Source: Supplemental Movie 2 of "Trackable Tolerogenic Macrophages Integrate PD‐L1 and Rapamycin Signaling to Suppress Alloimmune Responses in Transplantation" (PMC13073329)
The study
The authors modify mouse RAW264.7 macrophages with IFN-γ (to raise PD-L1) and an azide sugar (a tag for tracking), then let them take up PLGA nanoparticles carrying the drug rapamycin. They test these cells in culture and in mice with skin grafts.

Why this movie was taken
It belongs to the culture tests of how the nanoparticle cargo behaves in an inflammatory setting. The frames are labelled "LPS stimulation"; LPS is a bacterial product used to mimic inflammation. Red is the dye DiI, carried by the nanoparticles, so it reports nanoparticles and not cell outlines or the drug itself. Single panel, live fluorescence time-lapse, 50 frames; no clock is printed and the frame interval is not stated. Scale bar 20 µm (a second bar at lower left reads 29.2 µm). The red circle is a drawn annotation whose meaning is not explained. The match to the text rests on the file caption and the label; the movie has no descriptive legend.

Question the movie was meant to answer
Where is the nanoparticle signal, and does its position or brightness change over time under LPS?

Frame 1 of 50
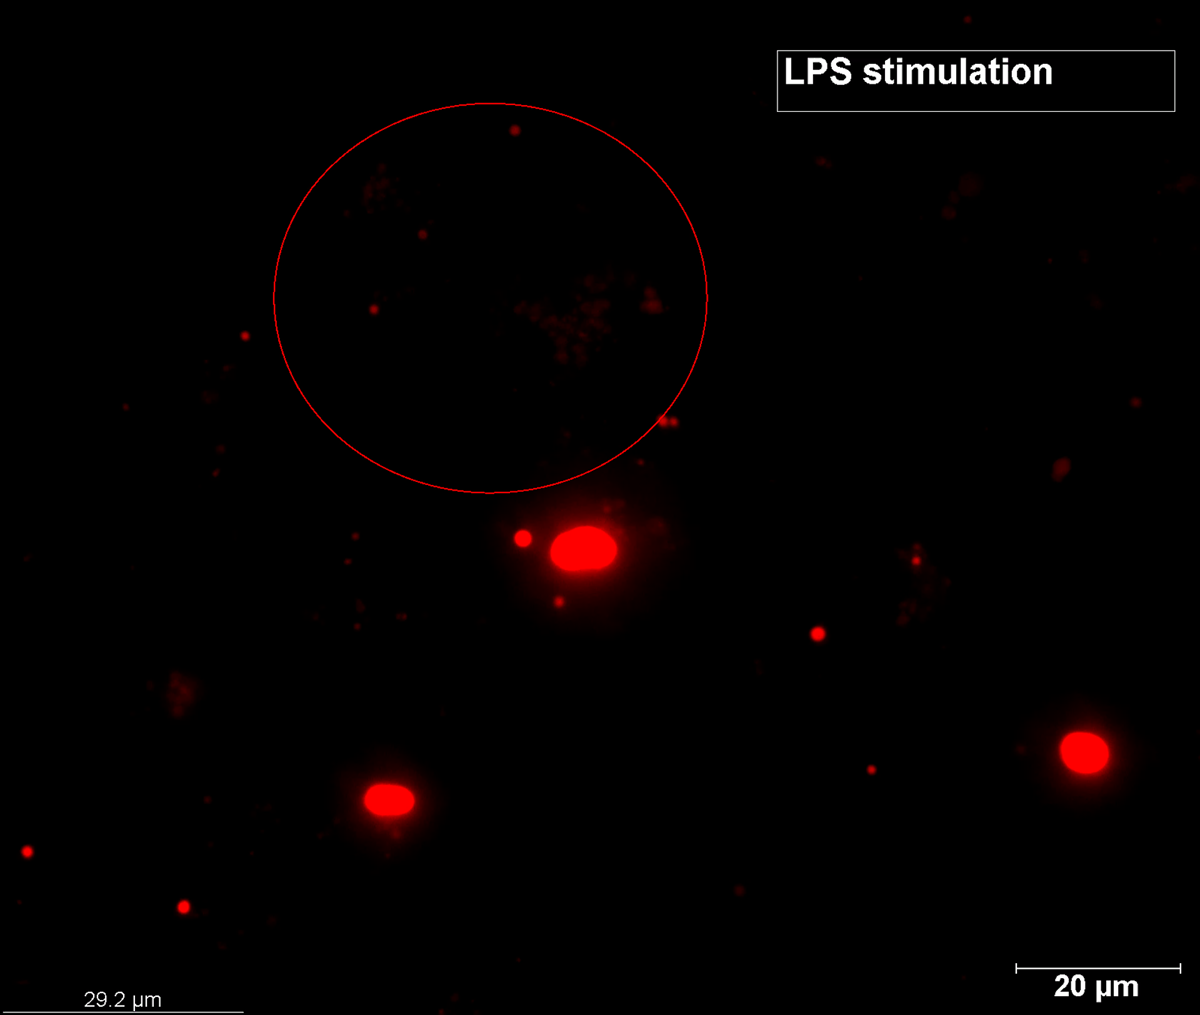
RAW264.7 macrophages constantly sample their surroundings. They engulf particles by phagocytosis and macropinocytosis, and in macrophages generally this cargo moves into endosomes and then acidic lysosomes, where PLGA slowly hydrolyses and can free its rapamycin. LPS acts through TLR4; in other work it makes macrophages spread and ruffle (PMC4010488) and remodels their endolysosomes (PMC6913987). The experiment asks whether the cargo stays put, moves or is released. DiI stays with PLGA particles well in model media (PMC8399891), so it reports particles rather than drug.

At the start, the cargo lies both inside and outside cells, which the paper's frame-matched bright-field movie of this field shows. The circle encloses a cluster of attached macrophages. Its largest faint patch is vesicles in one spread macrophage and in a granular, rounded neighbour pressed against it; smaller patches sit in other cells, and many cells hold little. Three saturated deposits, about 6–8 µm long, are smooth refractile ovals outside the cells: the central and lower-left ones touch rounded macrophages, the right one does not. They may be large particle aggregates, but their identity is untested. Most isolated bright dots of 1–2 µm are refractile spheres in the medium, too large to be single nanoparticles. One frame cannot show any response to LPS, so this is the baseline.

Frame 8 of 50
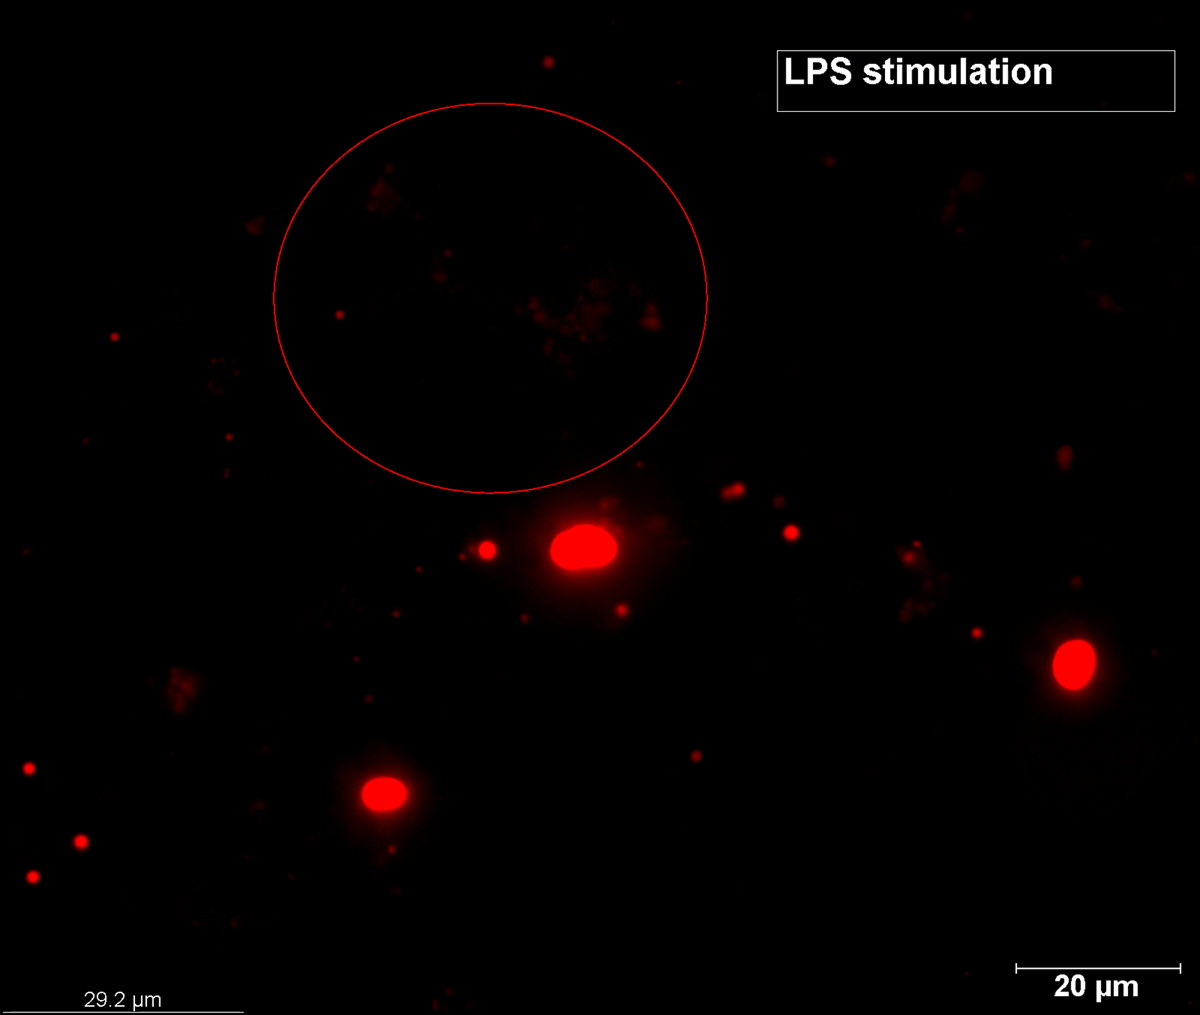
The cargo now separates into two populations: held by cells and mobile in the medium. The faint patches, including the largest one shared by the spread macrophage and its granular neighbour, stay with their cells while individual puncta shift by about a micrometre, as vesicles jostling in cytoplasm would.

One cell-associated punctum goes further. It creeps about 4 µm along the border of the macrophage at the corner of the circled cluster, toward the point where several cells meet, and smaller vesicles gather near it. Its slow, one-way path differs from diffusion; vesicle transport or movement of the cell border could carry it.

In contrast, many isolated dots wander 10–20 µm, often reversing between frames. Near the right deposit, two dots share its drift as it travels about 11 µm and turns. This suggests spheres and bodies carried by diffusion and fluid flow outside cells rather than by motors. The central and lower-left deposits hardly move, which fits their contact with rounded macrophages.

No deposit or patch visibly dims, disperses or sheds a dot, so release under LPS is not shown, though saturation could mask small losses.

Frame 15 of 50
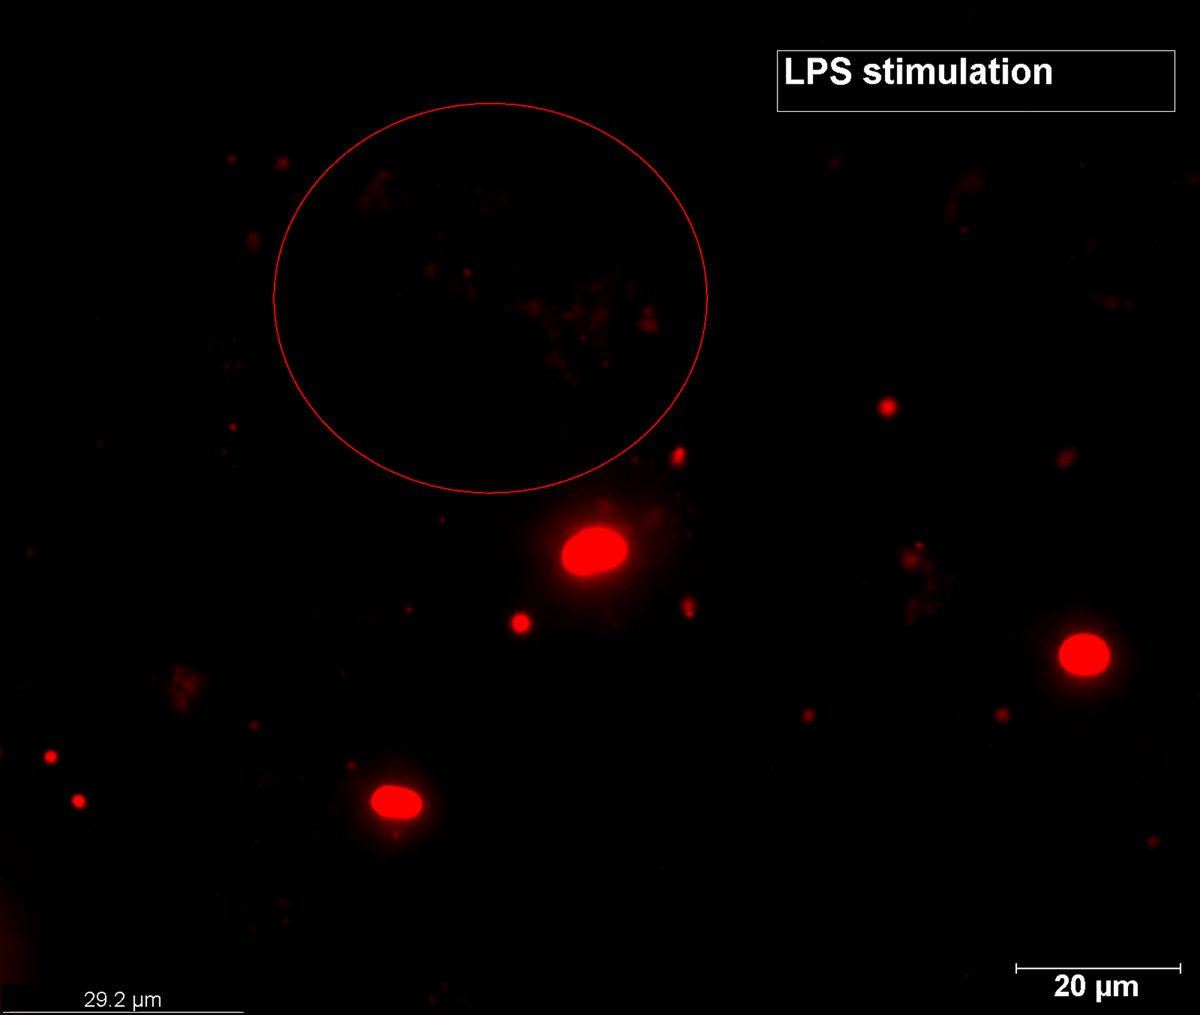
Cell-held and mobile cargo remain distinct, with no visible sign of release. The punctum creeping along the corner macrophage advances another 3 µm and reaches the junction where the clustered macrophages meet. In the spread macrophage, the vesicle band lengthens along the cell edge facing the granular neighbour. Both changes suggest endosome traffic coupled to cells reshaping against one another, and neither can be attributed to LPS alone.

The mobile spheres move in different directions: one on the right wanders about 19 µm, while a joined pair turns over as it nears the circle's edge. This uncoordinated, reversing motion favours Brownian diffusion in the medium, with at most a weak shared drift. The bright dot beside the central deposit moves past it, but it was already a separate sphere, so it was not shed.

All three deposits rock, with net shifts of only 1–2 µm. The right one no longer drifts, perhaps because it has settled or become tethered. The central and lower-left ones stay against their rounded macrophages, so they are probably lightly stuck to those cells. None visibly shrinks, though saturation limits this test. Dots that vanish or appear probably cross the focal plane or field edge.

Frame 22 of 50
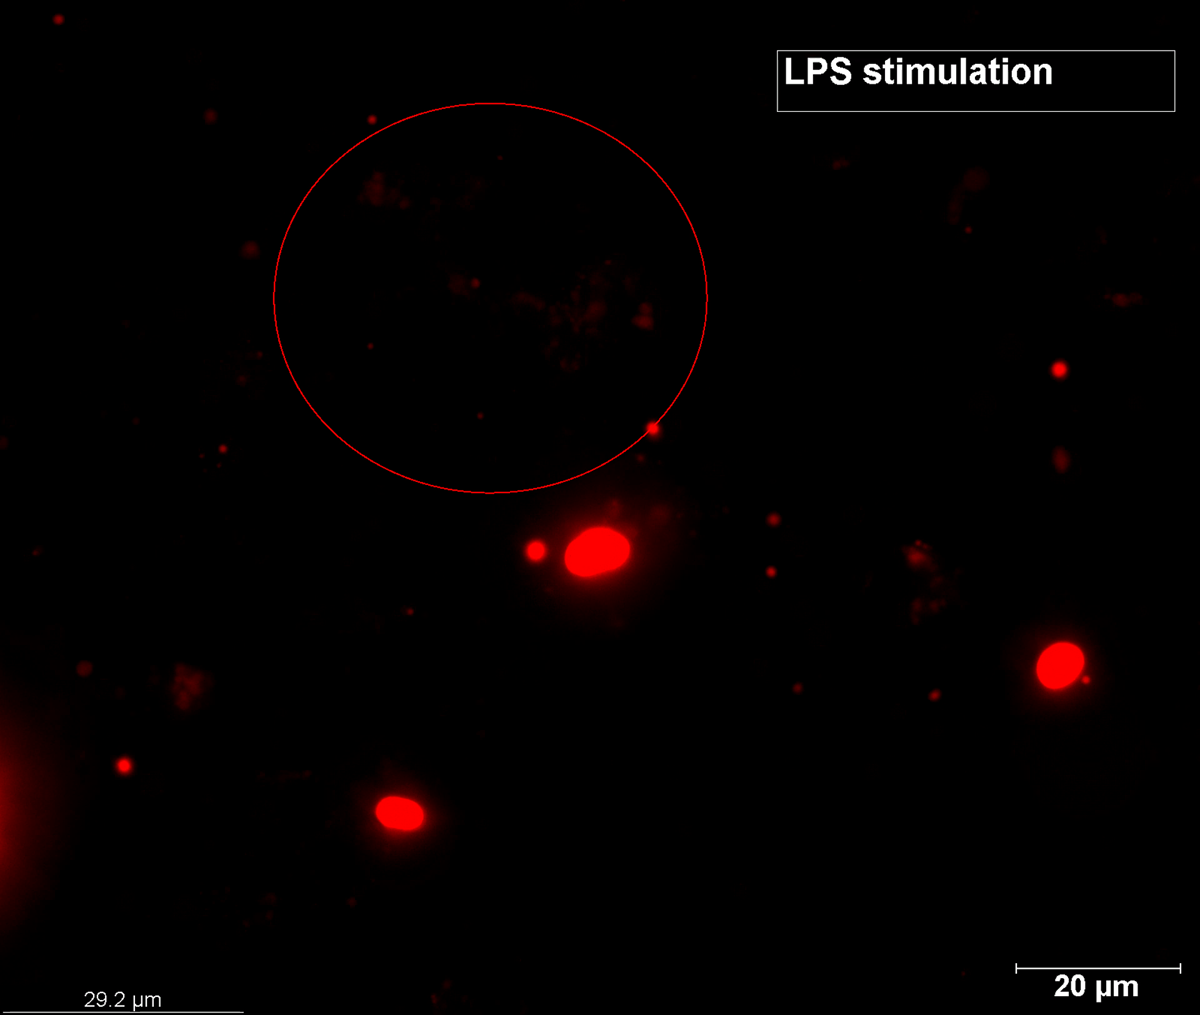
The vesicles of the spread macrophage begin to sort into two groups. One lines up along the cell's edge toward the junction with its neighbours and the other sits nearer the opposite corner, their centres about 8 µm apart at the end. The earlier creeping punctum now stays at that junction, moving only about 1.5 µm. This is rearrangement inside a cell, by vesicle transport or by the cell reshaping, without visible loss of cargo.

Outside the cells, spheres meet the deposits without visibly merging or breaking off. A small dot now beside the right deposit approached from outside over several frames. The bright dot near the central deposit climbs past its side, nearly touching it, and then separates, so close contact alone does not secure capture.

The right deposit turns and shifts about 3 µm, mostly early, then varies by about 1 µm, fitting a loosely settled body. Farther up, a dot travels about 21 µm, ending with several steps in one direction; local flow may be adding to its diffusion.

The spreading glow at the field edge probably comes from another bright body approaching from outside, although diffuse dye cannot be excluded.

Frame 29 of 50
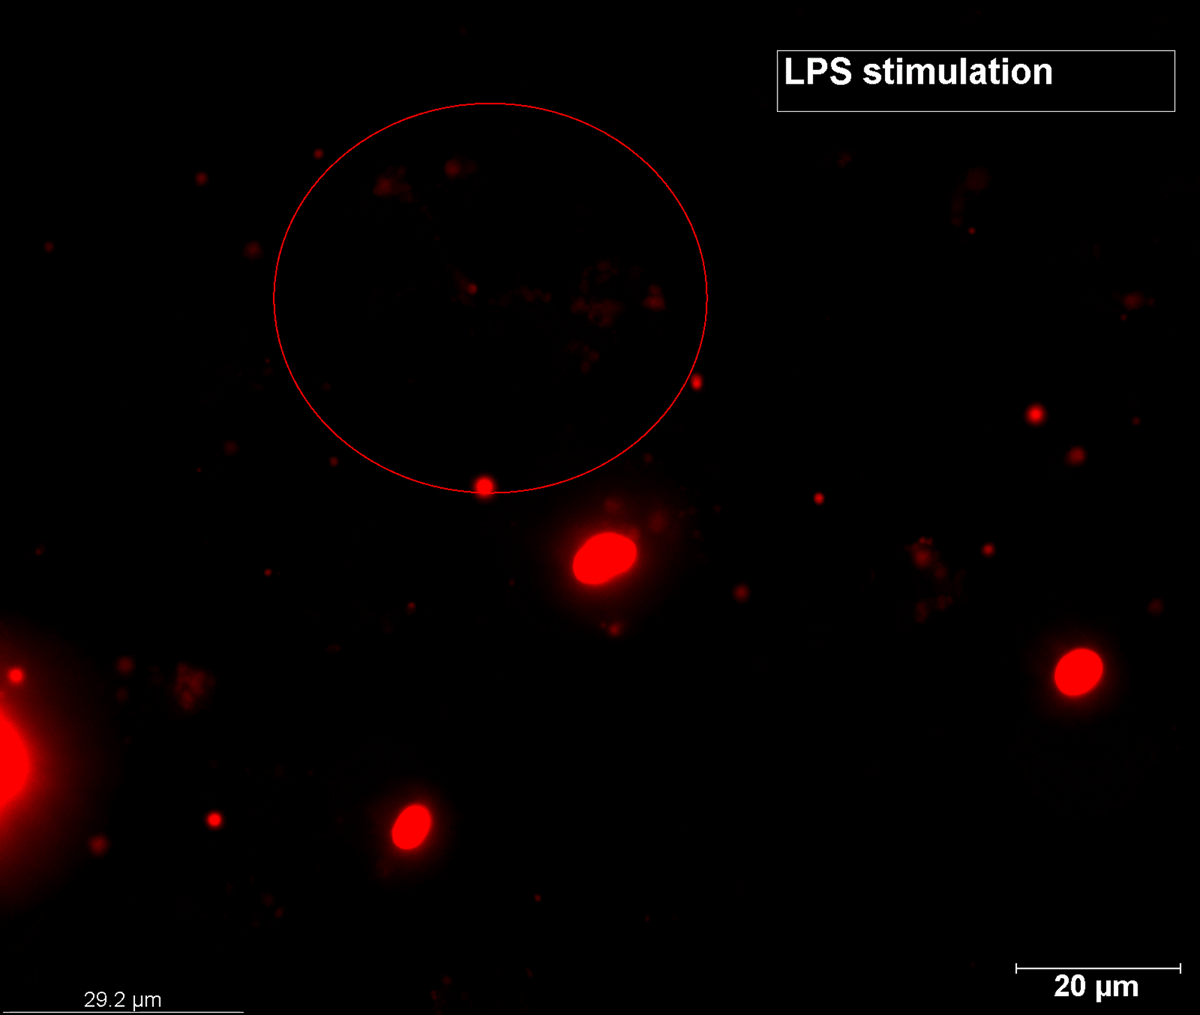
The spread macrophage's cargo has split clearly: one row of vesicles lies along its edge near the cell junction and another group at its opposite corner, now about 10 µm apart, with little between them. The punctum at the junction holds its place. Nearby, a pair of bright dots comes into focus at the rim of a neighbouring macrophage; bright-field shows refractile spheres resting outside the cell, so this is attachment or settling, not yet uptake.

A saturated body also enters at the left edge where only a glow was visible before, making diffuse dye less likely as the glow's main source. The exposed part is about 12 µm tall and has a smooth refractile outline like the other deposits. A dot touches its margin and reappears apart from it, but the field edge hides too much to tell shedding from a chance encounter.

Contacts elsewhere remain temporary. The bright clump lingers beside the central deposit, then leaves for the circle's lower edge, and the small dot beside the right deposit is gone. The lower-left deposit swings from flat to nearly upright while shifting about 2 µm around the rounded macrophage it touches, so its changing outline is tumbling, not cargo loss. Release under LPS remains undemonstrated.

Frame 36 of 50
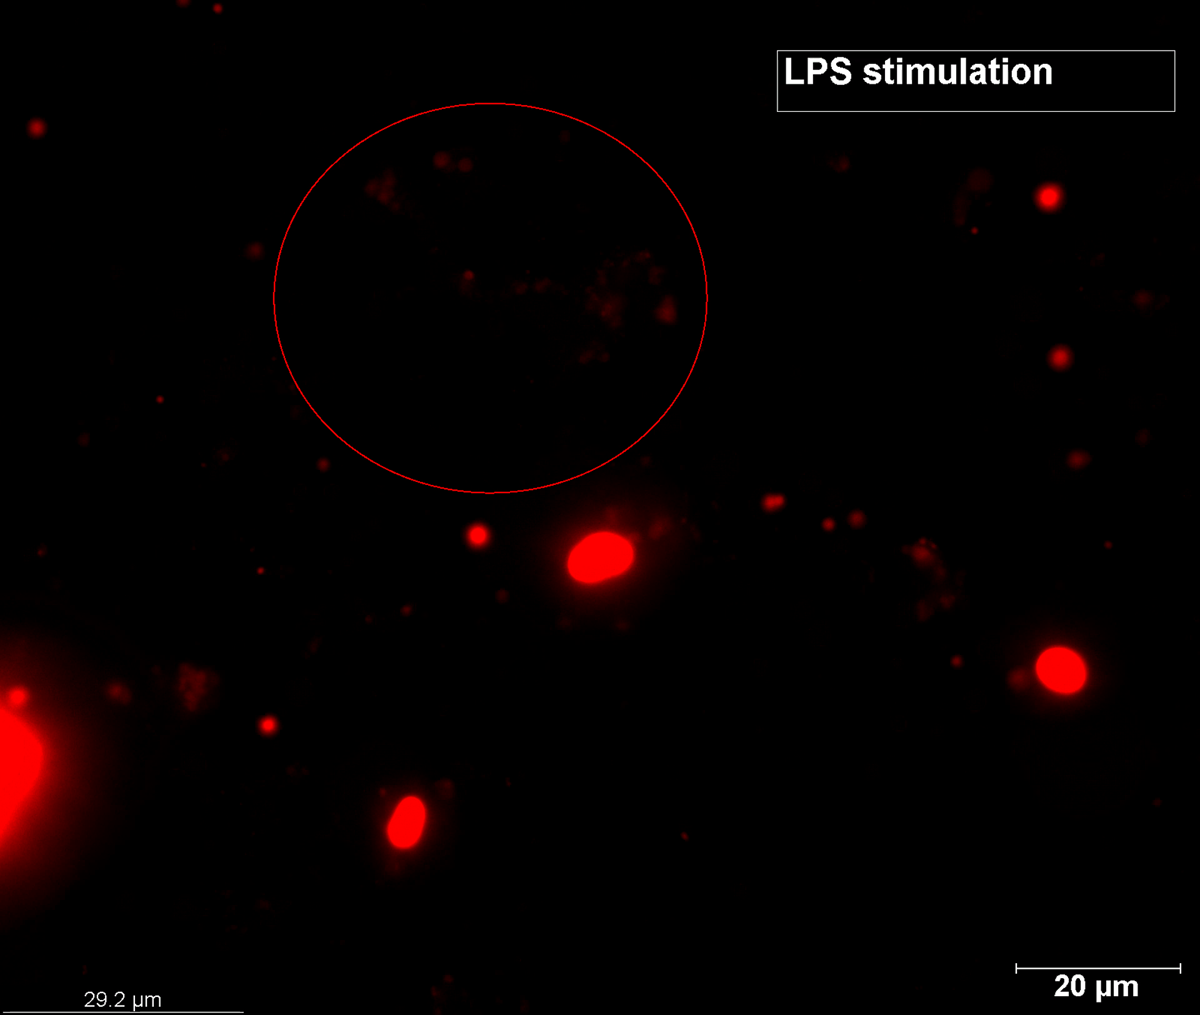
Inside the circle, the cells move and take their cargo with them, still without visible release. The granular neighbour shifts nearly 2 µm outward early, and its rightmost puncta travel with it by the same amount, so this is cell movement rather than vesicle traffic. The two vesicle groups in the spread macrophage remain apart, at about 11 µm, while its nucleus becomes visible between them in bright-field; a flatter cell would do this, though focus may contribute. LPS makes macrophages spread in other work, but this one cell cannot show that LPS is the cause.

The spheres in the medium keep meeting without merging. Two dots between the central and right deposits touch and part. A two-lobed clump travels about 17 µm from the circle's edge and remains paired. The bright clump returns to the central deposit, then retreats. A dim sphere stays beside the right deposit over several frames without a proven attachment.

A second bright dot appears on the right from an unseen source, most likely from outside the focal plane. The left-edge body edges about 1.6 µm farther into view, which explains its larger visible area.

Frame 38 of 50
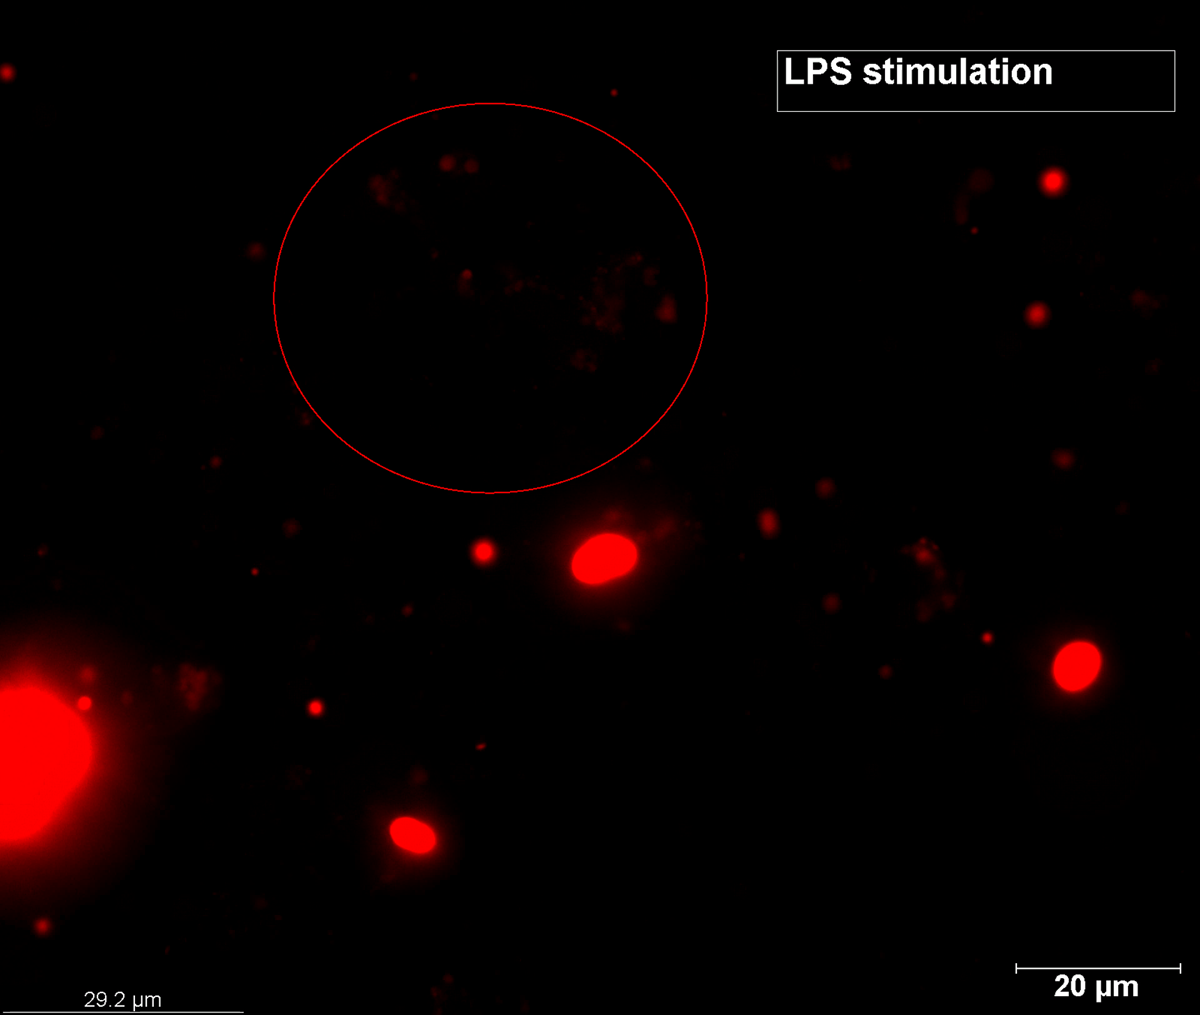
A very large body is moving into view as a unit: its margin advances about 6 µm over two intervals, much faster than before, and the exposed part is now roughly 18 µm tall. In bright-field it is a lobed, folded, strongly refractile mass with no nucleus or granular cytoplasm, unlike the macrophages around it. It is therefore probably a large aggregate or other foreign body rather than a loaded cell, although its composition is untested and saturation exaggerates its size. The macrophage ahead of it, with its patch of vesicles, stays put, excluding stage drift, so the body is probably carried or rolling. The dots at its margin are separate spheres in the medium, some of which were already nearby, so they are not evidence of shedding.

The dim sphere beside the right deposit has left, which argues against firm attachment. The lower-left deposit tumbles from upright to nearly flat against its macrophage without clear loss of cargo.

Inside the circle, the vesicle groups in the spread macrophage keep their two positions and jostle slightly. Release under LPS remains undemonstrated.

